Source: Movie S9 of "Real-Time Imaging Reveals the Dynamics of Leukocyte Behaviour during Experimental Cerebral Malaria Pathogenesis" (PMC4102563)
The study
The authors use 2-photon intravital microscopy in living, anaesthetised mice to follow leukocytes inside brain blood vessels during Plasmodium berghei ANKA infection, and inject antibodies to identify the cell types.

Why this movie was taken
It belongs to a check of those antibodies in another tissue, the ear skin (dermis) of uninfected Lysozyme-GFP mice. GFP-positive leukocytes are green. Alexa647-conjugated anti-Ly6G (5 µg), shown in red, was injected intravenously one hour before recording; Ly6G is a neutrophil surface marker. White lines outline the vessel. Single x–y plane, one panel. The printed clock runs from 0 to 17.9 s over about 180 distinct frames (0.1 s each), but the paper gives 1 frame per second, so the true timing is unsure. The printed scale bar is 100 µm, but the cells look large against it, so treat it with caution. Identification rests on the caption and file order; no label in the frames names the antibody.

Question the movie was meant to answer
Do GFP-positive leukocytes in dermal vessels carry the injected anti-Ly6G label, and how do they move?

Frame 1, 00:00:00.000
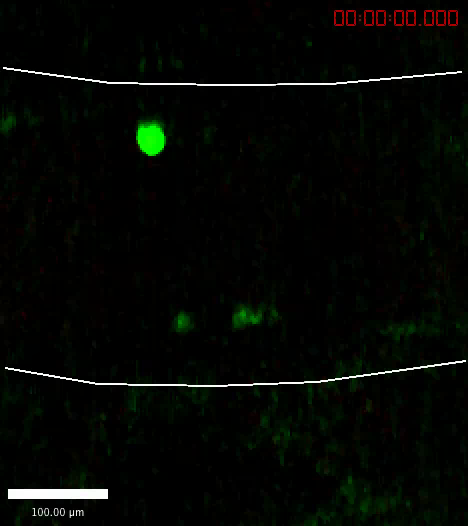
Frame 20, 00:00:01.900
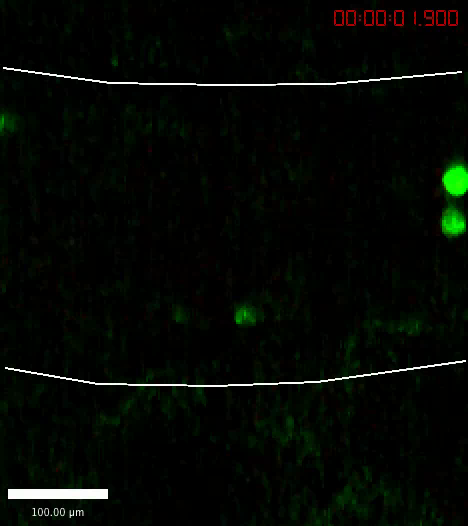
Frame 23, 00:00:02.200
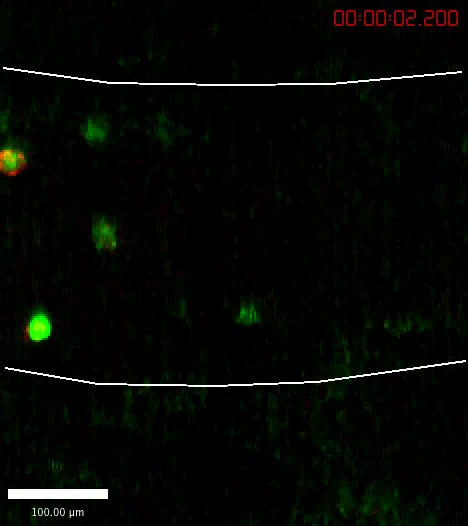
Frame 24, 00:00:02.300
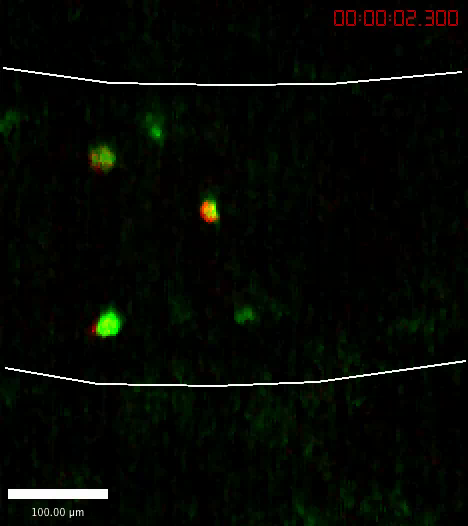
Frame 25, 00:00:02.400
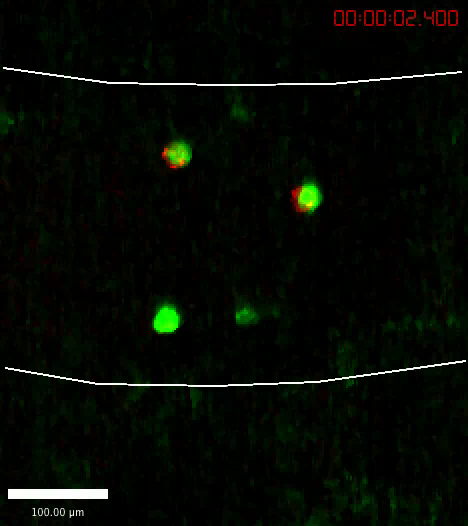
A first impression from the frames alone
Cell narrowing along the flow axis may give an internal test of the uncertain frame rate. Slivers are one cell tall but very thin along the flow, and the noise is streaked across the vessel. Both suggest that fast scan lines run across the flow and that the slow axis runs along it. Several bright travelling cells are also narrower along the flow than across it (3.0, 6.6, 16.3 s), while a slower one looks rounder (17.3 s). Shear would stretch cells along the flow, so scan motion fits better. If scanning fills the frame time, a sliver one sixth of a cell wide implies about five to seven field widths per frame, roughly 80-120 cell diameters. With 10 µm cells that is about 1 mm/s at one frame per second, but about 10 mm/s by the printed clock. The slower value is more plausible for dermal venous flow, so this supports one frame per second and rolling for the compact cells.

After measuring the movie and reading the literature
Scan-thinned flowing cells fit the stated frame rate
In 180 frames about eight slivers, two or three scan columns wide, look like fast white blood cells that the laser crossed only briefly, which fits the one frame per second the paper already states; the narrowing of the slower rolling cells showed no detectable link to their speed.

White cells in a skin vessel can roll slowly along the wall or be carried far faster in the stream. The first reader proposed that cell shapes reveal both speeds and so settle whether frames are 1 s or 0.1 s apart. The decisive test, microscope metadata, is unavailable; the speed-dependence test was null.

The slivers are there. After the looped half is discarded, 8 appear in 180 frames (79, 102, 103, 112, 113, 119, 123, 159), two or three native columns wide. Five are cell-tall, three about half that, and several are dim. None is thin the other way. A slow scan axis along the flow, crossing fast cells in a few lines, fits best. But the two other dermal movies gave no clear cell-tall example, only small thin events, 10 in S7 and 1 in S8.

The second leg fails. Most large cells are taller than wide (median ratio 0.91, n=143), but the ratio did not measurably depend on step (35 triplets, p=0.27; stricter 18, slope zero). The predicted effect is inside the error. Edges are softer along y than x (about 12 and 8 px against 5), so smear may elongate cells without motion. Against that, S8 cells are rounder when slow or stationary (0.96, 1.11, against 0.88), and its within-movie slope is negative, though 10-20 times too steep for scan compression and from few cells. The 16.3 s and 17.3 s cells hardly differ in step.

Scale needed care. Figure 3F shows frame 25's field with a 20 µm bar, about 0.30 µm per movie pixel. Native pixels are then 0.6 µm, as in Methods, suggesting a crop of a wider scan. If 500 lines fill the frame, slivers imply 1-4 mm/s at 1 frame/s, ten times that by the printed clock. A venule elsewhere carried about 1.5 mm/s.

Rolling makes the same choice more simply: 35 of 35 linked steps are 15-37 µm per frame, median 28, against 20-60 µm/s quoted by the authors and 57 µm/s in mouse ear. Both routes need outside velocities, so neither is an internal clock.

The source paper already says all movies run at 1 frame/s and mentions 'streaks'. The same distortion was reported on the same make of microscope, and its equation is published. Seen: slivers, narrow cells, rolling-sized steps. Inferred: scan motion and free-flow speed. Ordinary, already known, and useful only as a consistency check.

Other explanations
1) Compact-cell elongation is smear along the fast axis, optical or filter-related (0.55; cause untested). For: 10-90% green edge in the median profile of 64 bright cells is about 12 px at the top and 8 px at the bottom, against about 5 px at the sides (saturation makes this approximate); noise is longer along y; no detected relation to step. Against: in S8, at the same zoom, stationary cells are wider than tall (1.11; 239 measurements of only a few cells) and slow ones 0.96, versus 0.88 in S9. That order is what motion predicts.

2) Scan compression as main cause (0.2). Also against: within S8 the log slope is -0.0106 +/- 0.0052 per px (n=34, p=0.05), or -0.0206 +/- 0.0026 including stationary measurements, some 10-20 times steeper than scan compression predicts at steps of 5-12 px. This is a real-looking motion association in S8, but too large for scanning and based on few cells; cell shape differences between stuck and rolling cells may explain it.

3) Mixture of both (about 0.25): inside the error.

4) Shear stretch: would lengthen along the flow; not seen.

5) Slivers are detector spikes or codec blocks (0.1 overall, higher for the three half-tall ones). Against: five of eight are cell-tall, three near saturation, f123 carries both colours.

6) Stop-start rolling cells cut by a jump (0.1). The partial f159 cell and flat-sided f123 cell may be this.

7) Printed 0.1 s clock true (0.03): would need 10-44 mm/s free flow and, for 500 lines, 5000 lines/s; typical use of the same make is several hundred.

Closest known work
Nearest: PMC4059650 (opened). LaVision TriMScope, mouse cremaster and ear; lines run top to bottom and are added right to left; red cells flowing against the scan look 'much shorter', with it 'elongated', and at high flow/scan ratio only lines remain. Same effect and microscope make; geometry would match S9 only if its display was not rotated or flipped. Differs: red cells by third harmonic, known line rate.

PMC6610068 (opened): the equation D_app = D_real*V_scan/(V_scan - V), and the warning that velocity cannot be estimated directly from it because real size varies.

PMC7700516 (opened): neutrophil rolling in normal mouse ear 57 µm/s.

PMC4102563 (source, opened): 1 frame/s and 'streaks'.

Left as new: at most the use of such slivers to audit a movie's clock, not found in five searches.

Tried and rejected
Aspect ratio vs step in two segmentations: null, underpowered. S8 as slow/stationary control: order as motion predicts, but slope too steep for scanning and few unique cells. Median filter as cause of the two-column floor: not established, since one-column peaks exist inside the images and simulations did not match. S1 whole-frame events dominated by perivascular cells; the lumen mask still leaves one perivascular spot. Scan direction from the soft edge: it lies at the top, opposite to simple lag in a top-to-bottom scan, so direction or display flip stays unknown. Not run: metadata, red-cell line scan, expected sliver frequency.

